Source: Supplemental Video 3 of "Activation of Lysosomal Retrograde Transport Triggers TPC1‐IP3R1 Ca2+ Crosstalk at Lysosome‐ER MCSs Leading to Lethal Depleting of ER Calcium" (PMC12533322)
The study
The authors treat acute myeloid leukaemia cell lines with LW-213, a flavonoid compound, and study lysosomes, the endoplasmic reticulum, calcium and cell fate.

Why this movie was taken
To follow cytoplasmic calcium in living cells over time, alongside flow cytometry at fixed time points. If the match is right, these are THP1 cells (human leukaemia line, grown in suspension) preloaded with Fluo3-AM (green, brighter when calcium rises) and kept in 15 µM LW-213 at 37 °C and 5% CO2. They were filmed on a spinning disk confocal (Andor BC43, 20x objective) for a stated 9 h. There is one panel with one colour; no organelle marker is described. No clock is visible in the two frames seen, and the frame interval is not given. Scale bar 50 µm.

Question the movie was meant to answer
Does the cytoplasmic calcium signal change during the treatment, and if so when, how, and in which cells?

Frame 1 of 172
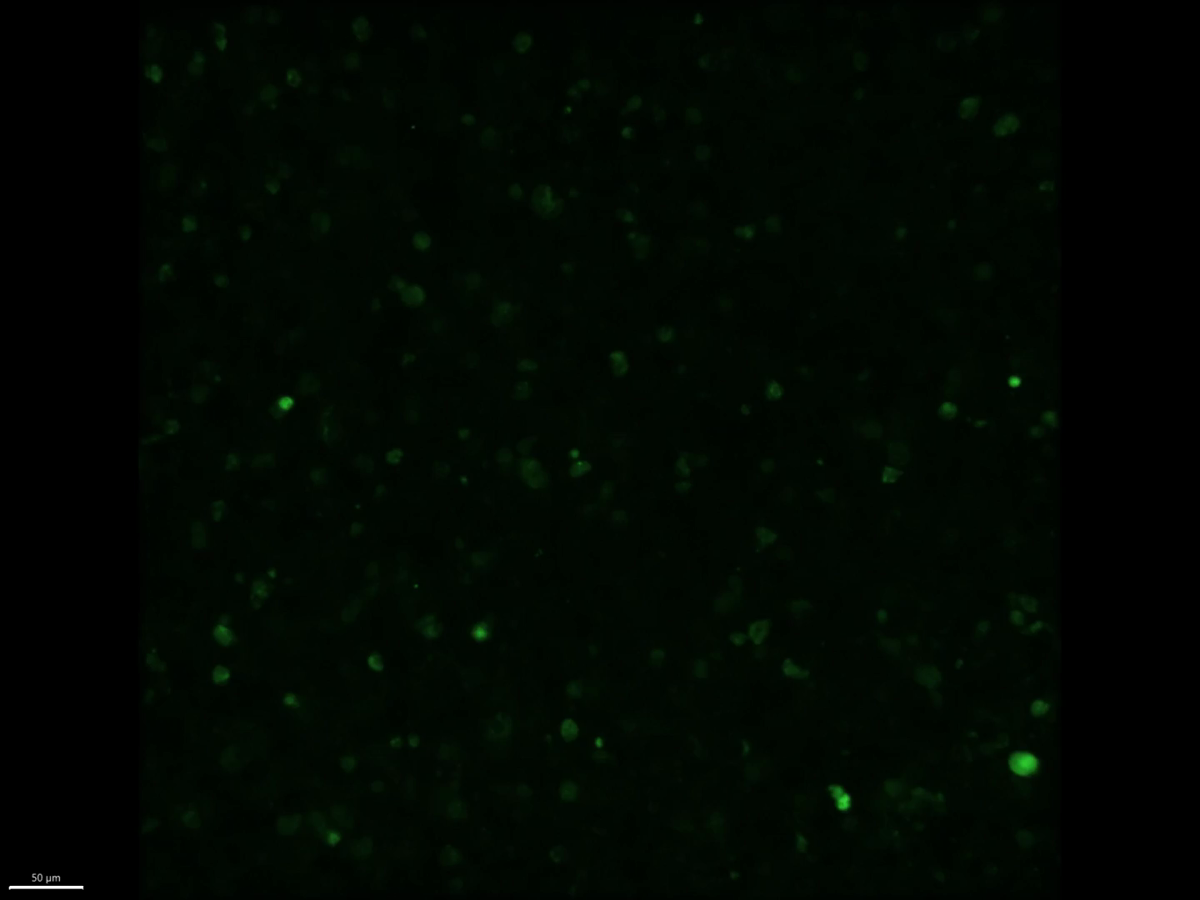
These are probably THP1 cells, round monocytic leukaemia cells that grow in suspension, loaded with Fluo3. Cells like these normally hold cytosolic calcium near 100 nM, against a roughly ten-thousand-fold higher level outside. Pumps in the plasma membrane expel calcium and SERCA loads it into the endoplasmic reticulum, while lysosomes form a smaller acidic store. Release from either store, or entry across the plasma membrane, would raise cytosolic calcium and brighten Fluo3. The experiment asks whether LW-213 upsets this balance over hours; Fluo3 alone cannot say which store or channel is responsible.

At this point most cells appear to be near rest: dozens of bodies about 10–15 µm across give only a weak signal, some of it patchy, perhaps where nuclei or vesicles exclude or trap dye. A few cells stand out, including one large, evenly bright cell, a bright adjoining pair and several small compact bodies. These may already have high calcium, as stressed or dying cells often do, but Fluo3 is not ratiometric, so heavier dye loading or shrinkage could also explain them, and many of the faintest cells are probably out of focus. The time since drug addition is unknown, so this is a starting reference rather than a proven untreated baseline.

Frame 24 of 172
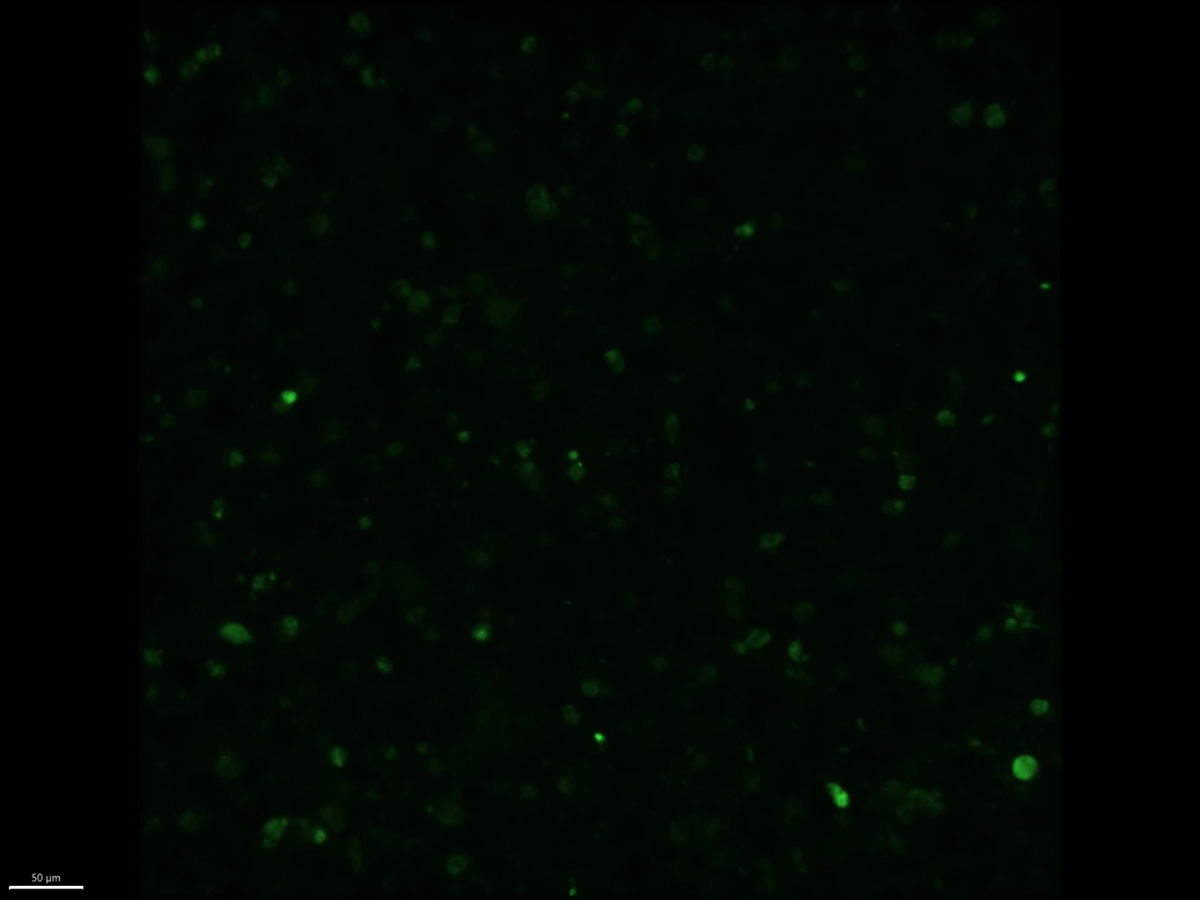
The population still holds its cytosolic calcium low: most cells keep the weak Fluo3 signal they started with, and no wave or shared rise crosses the field. If the 172 frames span the stated 9 h evenly, this covers roughly the first 70 minutes, so any drug effect on calcium is either slow or too small for Fluo3 to show here.

Individual cells do change. In the lower left, one rounded cell lengthens by about frame 16, briefly tapers at one end and stays elongated, which suggests an active actin cortex in a living, perhaps loosely attached cell. Its signal rises only modestly, and spreading or a focus shift could account for that. A small compact body near the lower centre becomes brighter from about frame 13, possibly a shrinking, dying cell or fragment gaining calcium or concentrating dye. The large bright cell dims somewhat and turns mottled; partial calcium recovery, dye leakage or sequestration, or a focus change could each explain it.

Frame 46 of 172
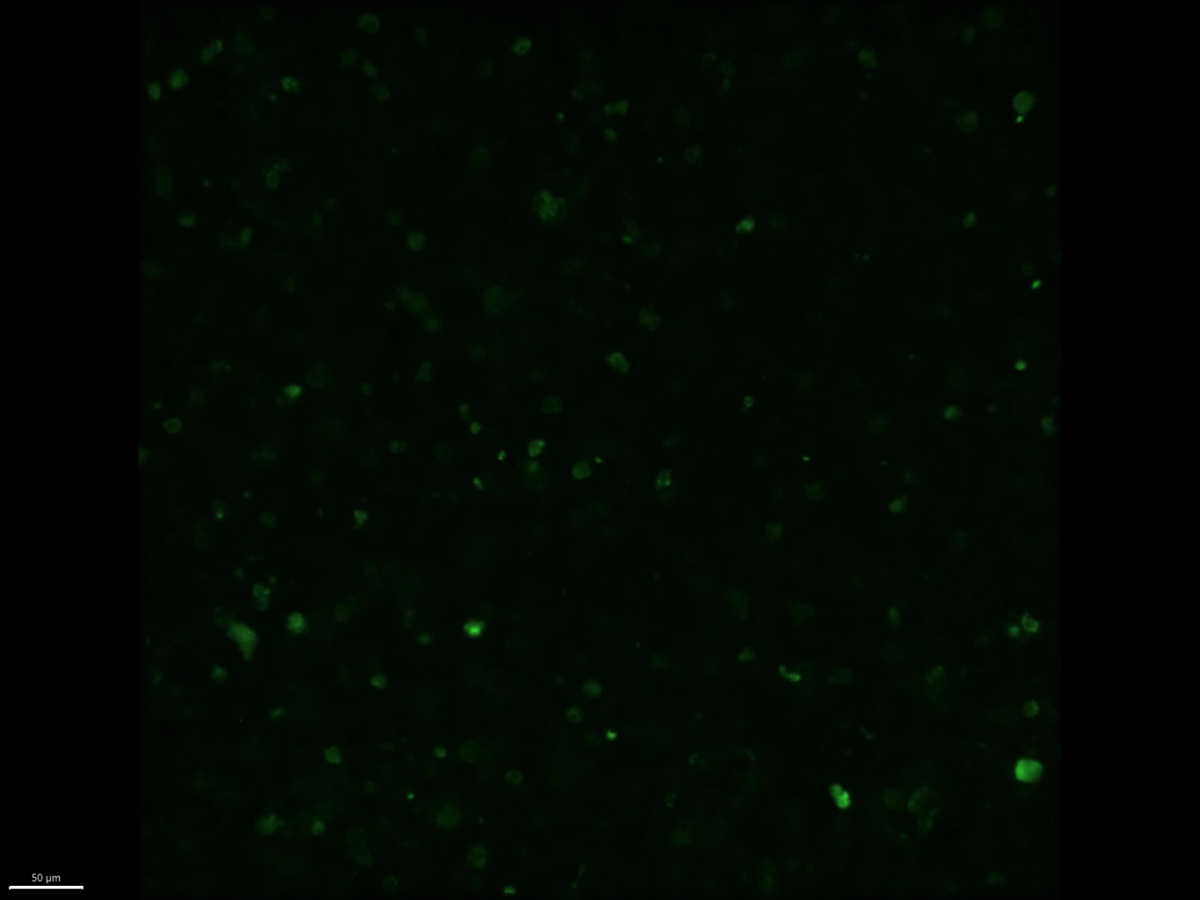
Cytosolic calcium stays low across most of the population, with no shared Fluo3 rise by roughly 2.4 h if the frames span 9 h evenly. Any common drug response is still slow or below detection, and the changes remain confined to single cells.

The elongated lower-left cell keeps remodelling: it tapers by frame 35, turns blunter and more irregular, then tapers again by frame 46. Such reversible changes need a working actomyosin cortex and ATP, so this cell is probably alive, and its signal shows no sustained climb. Its round neighbour flares at frames 39–41, drops to about a third by 43 and partly returns at 46, either a brief calcium transient or a pass through focus. A cell farther toward the centre has carried a bright spot since the start; the spot has come and gone several times and is strongest yet at 46. Dye trapped in a region that turns through focus would do this, though slow calcium oscillation is possible.

A bright cell higher on the left dims after about frame 29, as does the small compact body near the lower centre. Calcium clearance, dye loss or bleaching could explain this; for the small body, that weakens the idea of progressive calcium overload.

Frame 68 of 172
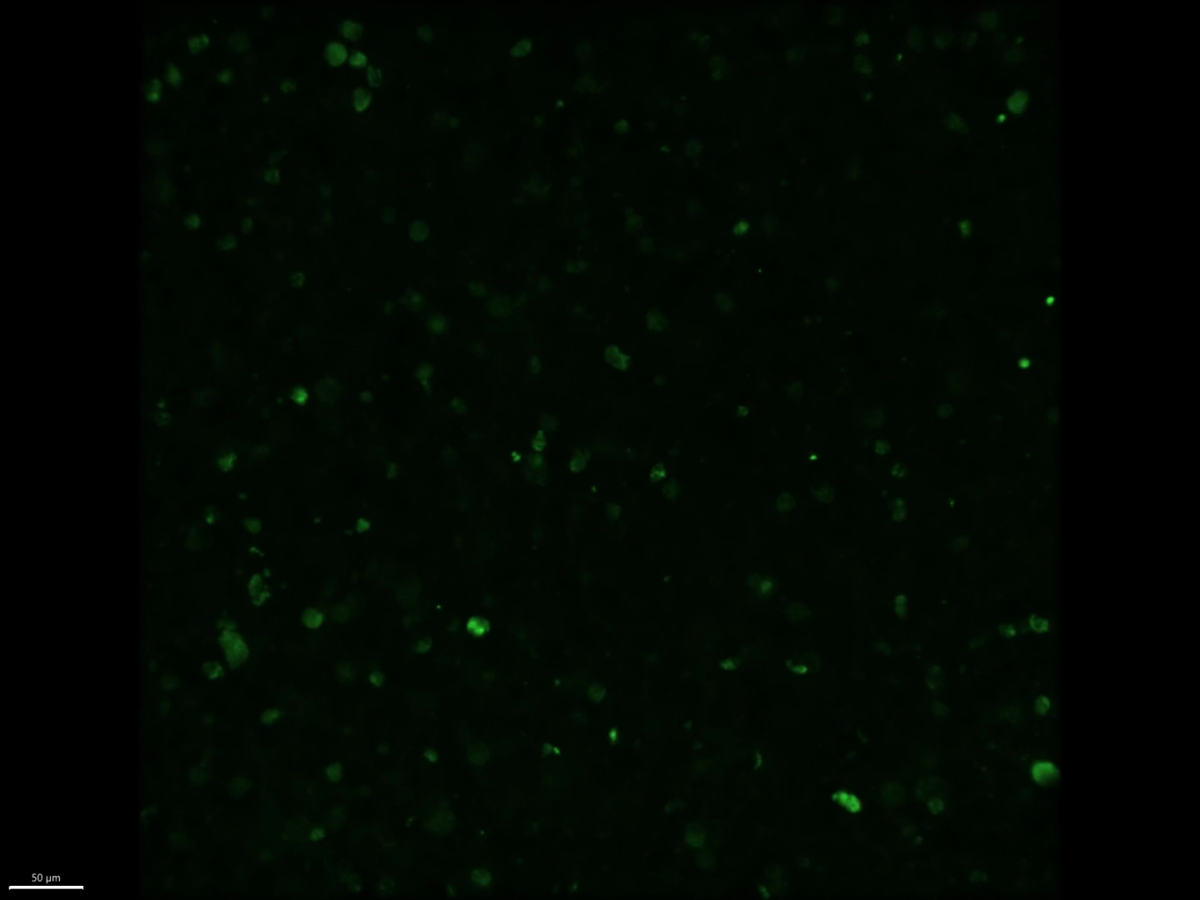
Cytosolic calcium remains low in most cells at about 3.5 h (if frames span 9 h evenly), so the population still shows no shared drug response. The clearest persistent change is in the cell toward the centre whose bright spot has come and gone since the start. The spot weakens to about frame 56, strengthens again from 57, and by 65–68 has become several bright lobes in a broader signal, about half again as strong in total as at 46. Free calcium normally evens out through a cell within seconds, so patches that keep returning over hours more likely mark Fluo3 trapped in a compartment, dense cytoplasm or an attached fragment, possibly with raised calcium as well.

The elongated cell becomes blunter, still without a sustained climb, and its round neighbour stays visible but does not keep brightening. The bright cell higher on the left, nearly lost by frame 60, is bright again at 67–68, so its dimming was not simply dye loss or bleaching. The large bright cell of frame 1 has fallen to about half its starting signal; calcium recovery, dye loss or focus could explain that. A group of moderately bright cells gathers near the upper left from about frame 53; suspended cells drifting or settling into focus would explain this without a calcium rise.

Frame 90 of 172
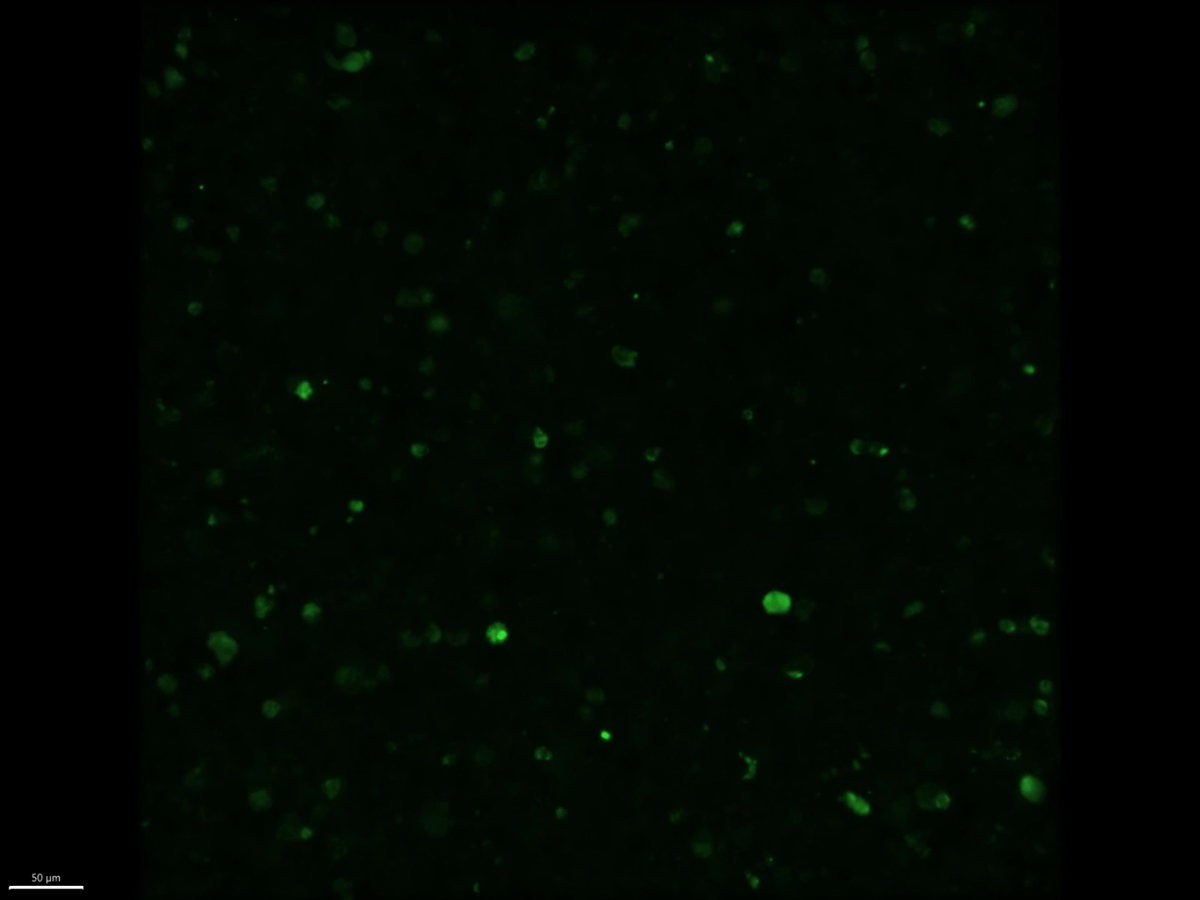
One cell right of centre now loses control of cytosolic calcium, the clearest single-cell event so far. A dim, blurred cell keeps its place through frame 76, then fluoresces intensely at 77, the very next image, so the rise took only about 5 minutes if 9 h is spread evenly. Over the next half hour its outline grows from about 14 to 17.5 µm across, while its peak signal slips by about a quarter by 88–90. The lasting, cell-wide signal suggests that influx or store release has overwhelmed the pumps, and enlargement with fading fits swelling that dilutes the dye as ion and water balance fails, perhaps early necrotic death. Its membrane probably still holds Fluo3, since rupture should release the dye. The edge sharpens as it brightens, so a focus shift could contribute, but nearby dim cells do not brighten with it.

The population otherwise stays low at about 4.7 h, so this looks like one cell crossing a threshold, not a synchronized response; without a control, LW-213 cannot be assigned as the cause. The multilobed cell keeps its bright patches, favouring trapped dye or dense compartments over a brief calcium signal. The elongated lower-left cell becomes more compact without brightening.

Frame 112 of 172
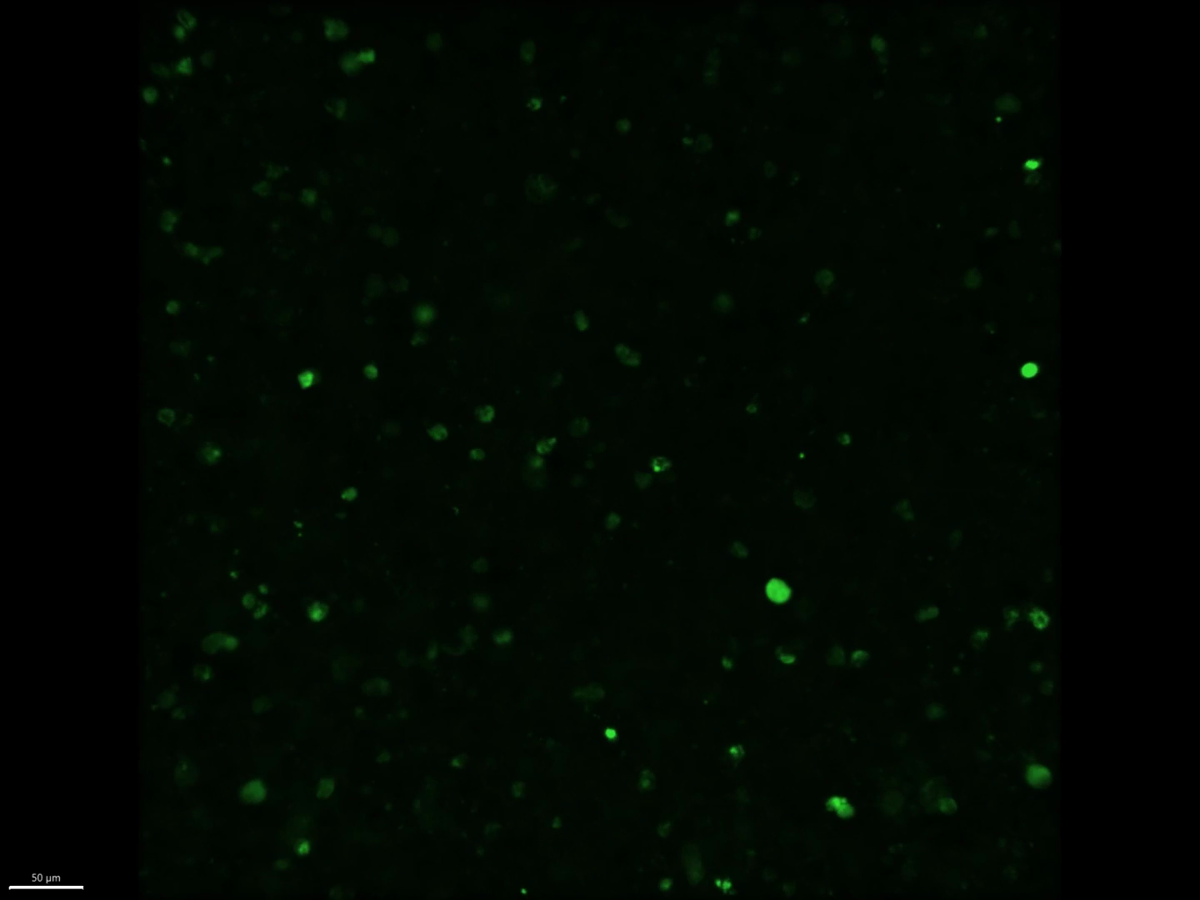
The cell right of centre fails to restore low calcium: its whole-cell Fluo3 signal stays strong about 1.8 h after onset, if 9 h is spread evenly. Influx or store release probably still outpaces the pumps, though Fluo3 may be near saturation and hide partial recovery. The cell goes from faceted to longer, then rounds up by frame 108 without clear further enlargement. It has kept its dye, so my earlier suggestion of necrotic swelling is weakened, at least as a rapid course to rupture.

A second cell, near the right edge, may be following it. This small body, already bright at the start, fills out at frame 104 and then stays compact and intense, suggesting calcium overload or dye concentrated by shrinkage. Another body above it is bright only from 111. At mid-left, the bright body that had dimmed and returned is now intense beside a dimmer cell, and the elongated cell's round neighbour has roughly doubled its peak signal since frame 90.

The multilobed cell shrinks and fades stepwise over frames 101–105, leaving a faint body that shows a patch again at 112; gradual fading and return favour departure from focus over rupture. Most cells stay dim at about 5.8 h, but about a quarter of visible bodies now pass a brightness that fewer than a tenth reached at the start, so a slow, unsynchronized rise may be beginning.

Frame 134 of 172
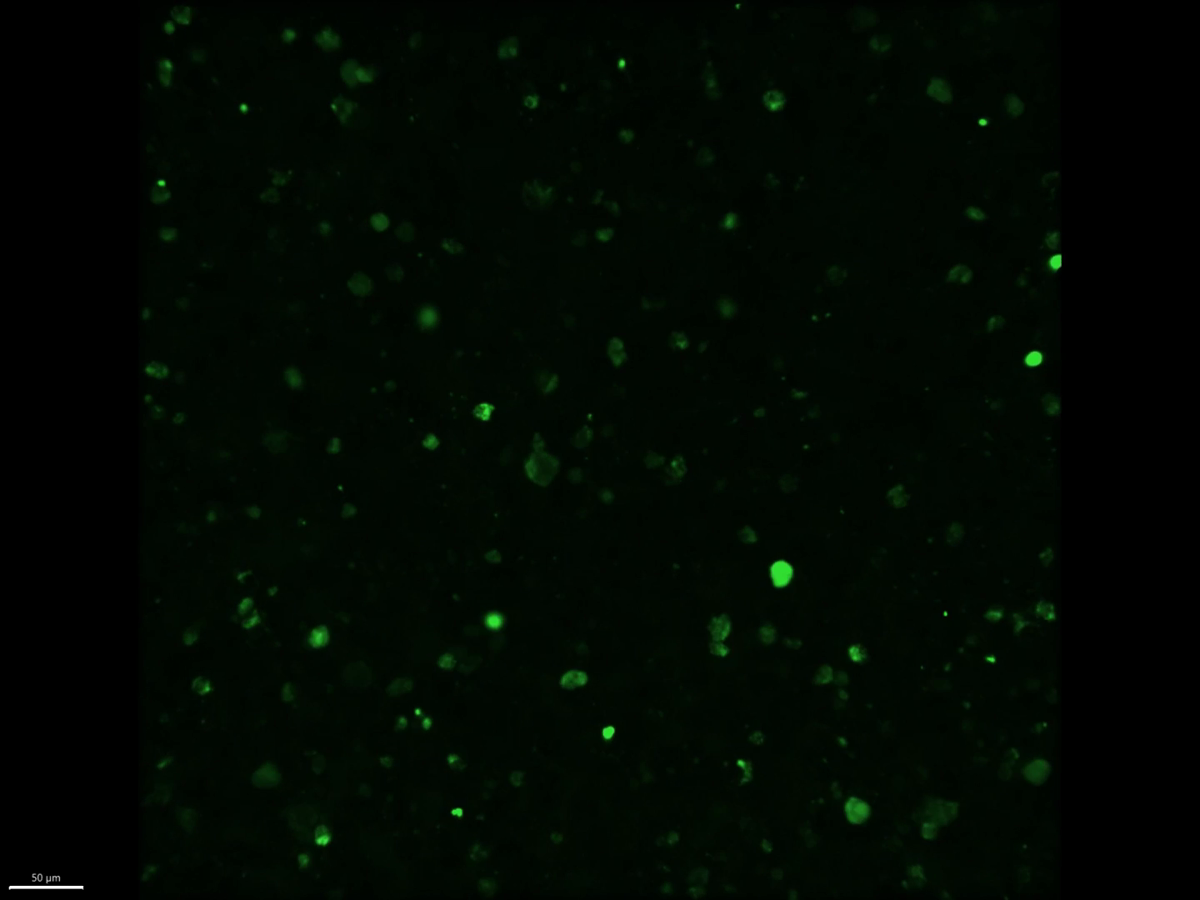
A third cell, below and left of centre, now appears to lose calcium control. A blurred body there strengthens slightly through frame 120, is intense by 122, the next image, and sharp and intense at 124, so the main step took only about 5 minutes if 9 h is spread evenly. That resembles the first cell's abrupt switch, as expected if influx or store release outruns the pumps past a threshold, although refocusing adds to it. By 134 it is smaller and hazier; focus drift, dye loss or partial recovery could explain this.

The first cell remains bright 3 h after onset, apart from a smaller, weaker interval at 124–128 that reverses by 131, so its membrane still retains dye. At mid-left, the bright body stays intense through 126 and is gone by 128, leaving the dim cell it had been lying against. Rupture, recovery or leaving focus are all possible. Another intense body at the right edge, first seen at 120, may have drifted in.

Abrupt failures accumulate singly, but the wider population is no longer flat. At about 7 h nearly a third of visible bodies pass a brightness that fewer than a tenth reached at the start, so a gradual rise probably underlies the sudden ones.

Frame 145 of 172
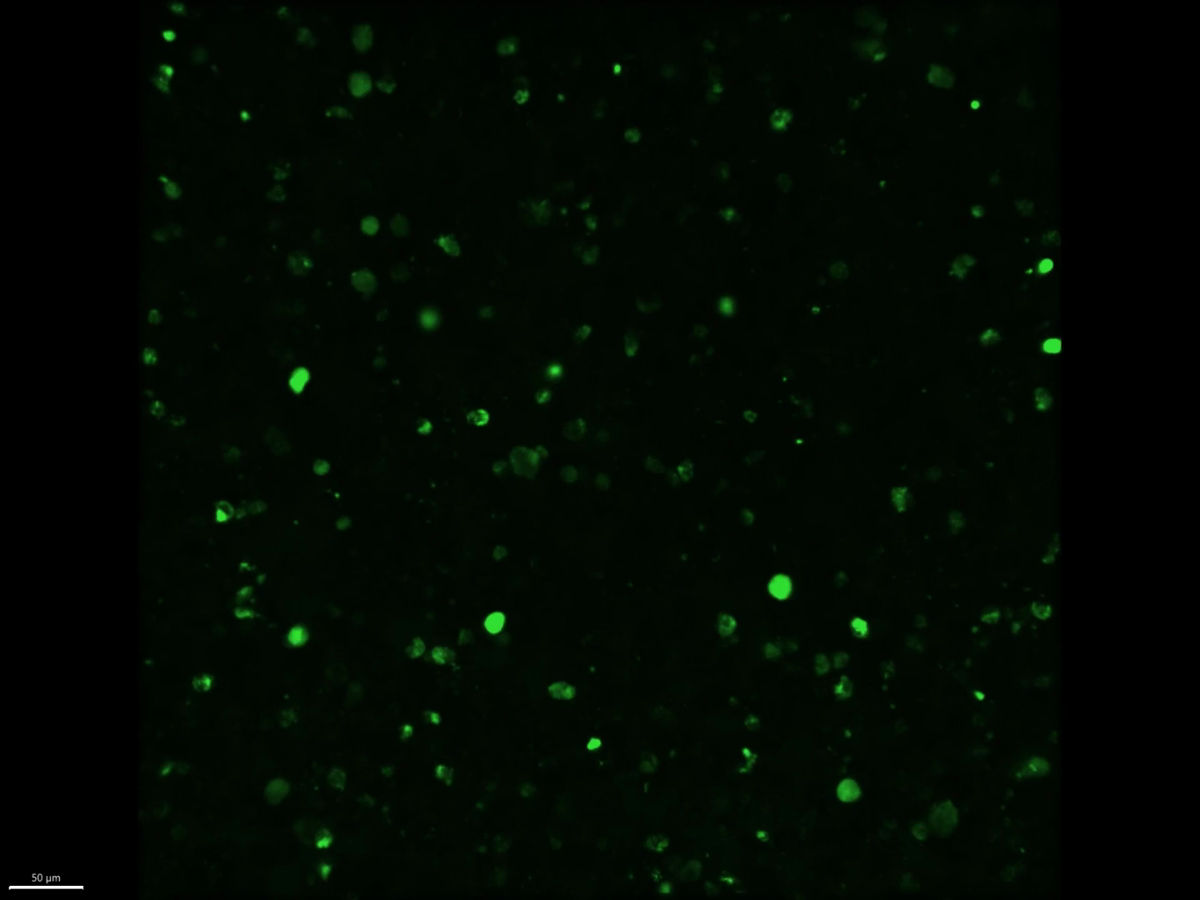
Calcium control continues to fail one cell at a time, at about 7.6 h if 9 h is spread evenly. The latest case is at mid-left, where the dim cell left behind when its bright companion vanished is brighter by frame 137, intense by 139, and stays bright and two-lobed through 145. A rise within about 15 minutes again fits influx or store release outrunning the pumps. The two lobes leave open that the bright companion has come back into focus over it.

The third cell, below and left of centre, is hazy and dim at 137–139, then sharp and intense from 141. Blur accompanying the dimming points to focus drift, so the haze at 134 was probably not dye loss or calcium recovery. The first cell becomes rounder yet remains intense about 3.6 h after onset, so its membrane evidently still retains dye despite the lasting overload. The lower-left round cell, once the elongated cell's neighbour, follows a slower course: its signal has climbed unevenly for hours and is now intense.

Less bright cells rise too. Among cells that can be followed from 112 to 145, the typical signal has increased by roughly half and none has clearly fallen. The population is therefore drifting upward without a synchronized wave.

